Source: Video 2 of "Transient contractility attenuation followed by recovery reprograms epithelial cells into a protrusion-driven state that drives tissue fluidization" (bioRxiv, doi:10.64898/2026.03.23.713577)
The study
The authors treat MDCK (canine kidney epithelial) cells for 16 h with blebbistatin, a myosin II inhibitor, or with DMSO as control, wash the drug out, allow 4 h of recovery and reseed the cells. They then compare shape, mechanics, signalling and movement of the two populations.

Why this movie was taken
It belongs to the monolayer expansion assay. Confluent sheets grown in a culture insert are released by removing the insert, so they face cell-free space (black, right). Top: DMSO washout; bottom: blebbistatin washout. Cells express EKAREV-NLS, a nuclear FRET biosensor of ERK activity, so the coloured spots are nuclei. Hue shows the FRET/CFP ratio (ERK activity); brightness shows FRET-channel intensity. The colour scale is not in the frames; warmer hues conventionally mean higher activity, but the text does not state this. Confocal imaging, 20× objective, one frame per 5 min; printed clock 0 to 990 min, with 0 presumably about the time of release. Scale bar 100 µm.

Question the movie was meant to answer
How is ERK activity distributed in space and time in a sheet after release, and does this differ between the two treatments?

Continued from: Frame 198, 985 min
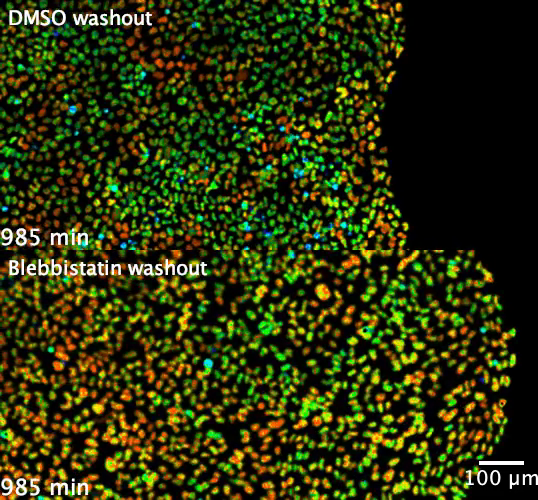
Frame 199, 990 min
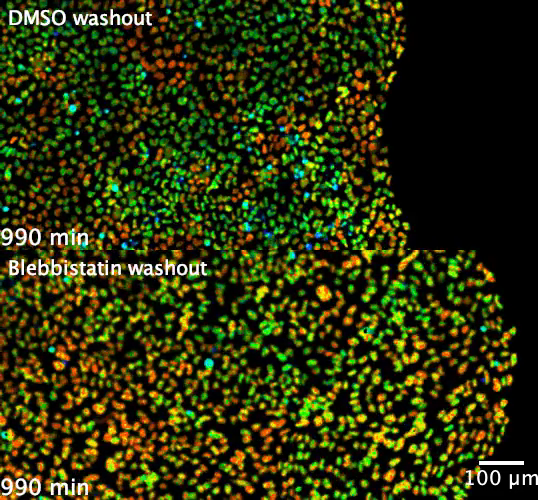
Five minutes is too short for much to change, so most cells keep their ERK state. The one modest trend in the control sheet is among cells within about 100 µm of the indented margin, where more nuclei reach high ERK. This fits a new pulse building at the edge while the sixth crest's cluster persists far deeper, with mostly low tissue between. In the blebbistatin-washout sheet, a few bulge-margin cells rise, but the change is close to frame-to-frame flicker; traceable cells move only about 1–4 µm.

Both sheets therefore end in different signalling regimes. Control cells went from a shared early drop to repeated inward pulses separated by low intervals. The blebbistatin-washout sheet began with one clear inward front of ERK and movement, advanced further, and ended broadly active, with high and low neighbourhoods carried along by the tissue rather than swept by waves. Past myosin inhibition may have altered coupling or stretch, but initial crowding differed too, and one field per treatment cannot separate these causes.

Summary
MDCK cells are mechanically linked, so a cell pulled by its neighbour can activate ERK, contract and stretch the next one. Earlier work supports this relay; here only the ERK sensor and nuclear positions are visible. I assume that warmer hues mean higher ERK activity.

The control sheet started almost uniformly active, dropped nearly synchronously by 25–40 min, recovered by 85 min, then drifted low. From about 480 min, compact crests ran inward at roughly 2–3.5 µm/min against the tissue's slow advance, with low-ERK cells between them. Cells with high ERK moved outward about twice as fast as low ones. Several crests coexisted to the end.

The blebbistatin-washout sheet started active near the margin and low in its crowded interior. A single front crossed the interior by about 210–230 min, together with the onset of movement. ERK then stayed intermediate to high in many cells, with patches carried outward by the tissue and only weak local pulses. By 990 min its margin had advanced roughly 415–520 µm, against 220–260 µm in the control.

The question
The movie answers the question partly. It shows clearly that the two sheets differ in these fields. Control ERK became organised into repeated inward pulses separated by low intervals (480–990 min; see 615, 730 and 890). The blebbistatin-washout sheet instead had one early inward front (0–230 min), then broad, patchy activity (250–990), whose local swings were about a third as large as the control's late in the movie. Neither pattern is a fixed gradient from the margin.

The movie does not show that past myosin inhibition caused the difference. Crowding already differed at 0 min, there is one field per treatment, and the colour scale is missing. Stretch can be read from nuclear motion, but tension cannot, and nothing tests whether ERK drove the faster advance.

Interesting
1. In control waves, local stretch peaked about 25–30 min before ERK, and outward speed peaked with ERK. The order fits stretch switching ERK on; the timing is secure here, the causation is not. Coupling was much weaker in the blebbistatin-washout sheet. Test: pull cells locally, or clamp ERK optogenetically, and see whether the other follows.

2. Control pulses recurred about every 2 h, often weakened with depth and sometimes travelled obliquely. Feedback recovery may set the interval, and local mechanics the route. Recurrence is secure; the cause is a guess. Test: pulse ERK at varied intervals and inhibit EGFR, whose ligands redundantly support such waves in MDCK sheets [PMC8548211].

3. Crowding changed in opposite directions. Control nuclei became smaller and somewhat closer as ERK fell, although the sheet spread (0 versus 515); the blebbistatin-washout interior loosened as ERK rose. Density or cell area may set baseline ERK. I am fairly sure of the trend, not its cause. Test: match seeding densities, and stretch or compress sheets.

4. Only the control showed the near-synchronous early drop; the deep blebbistatin-washout cells briefly rose at about the same time. The sheets may differ in sensitivity to insert removal or fresh medium, or in density. The drop is clear; its cause is a guess. Test: change medium without removing the insert, at matched density.

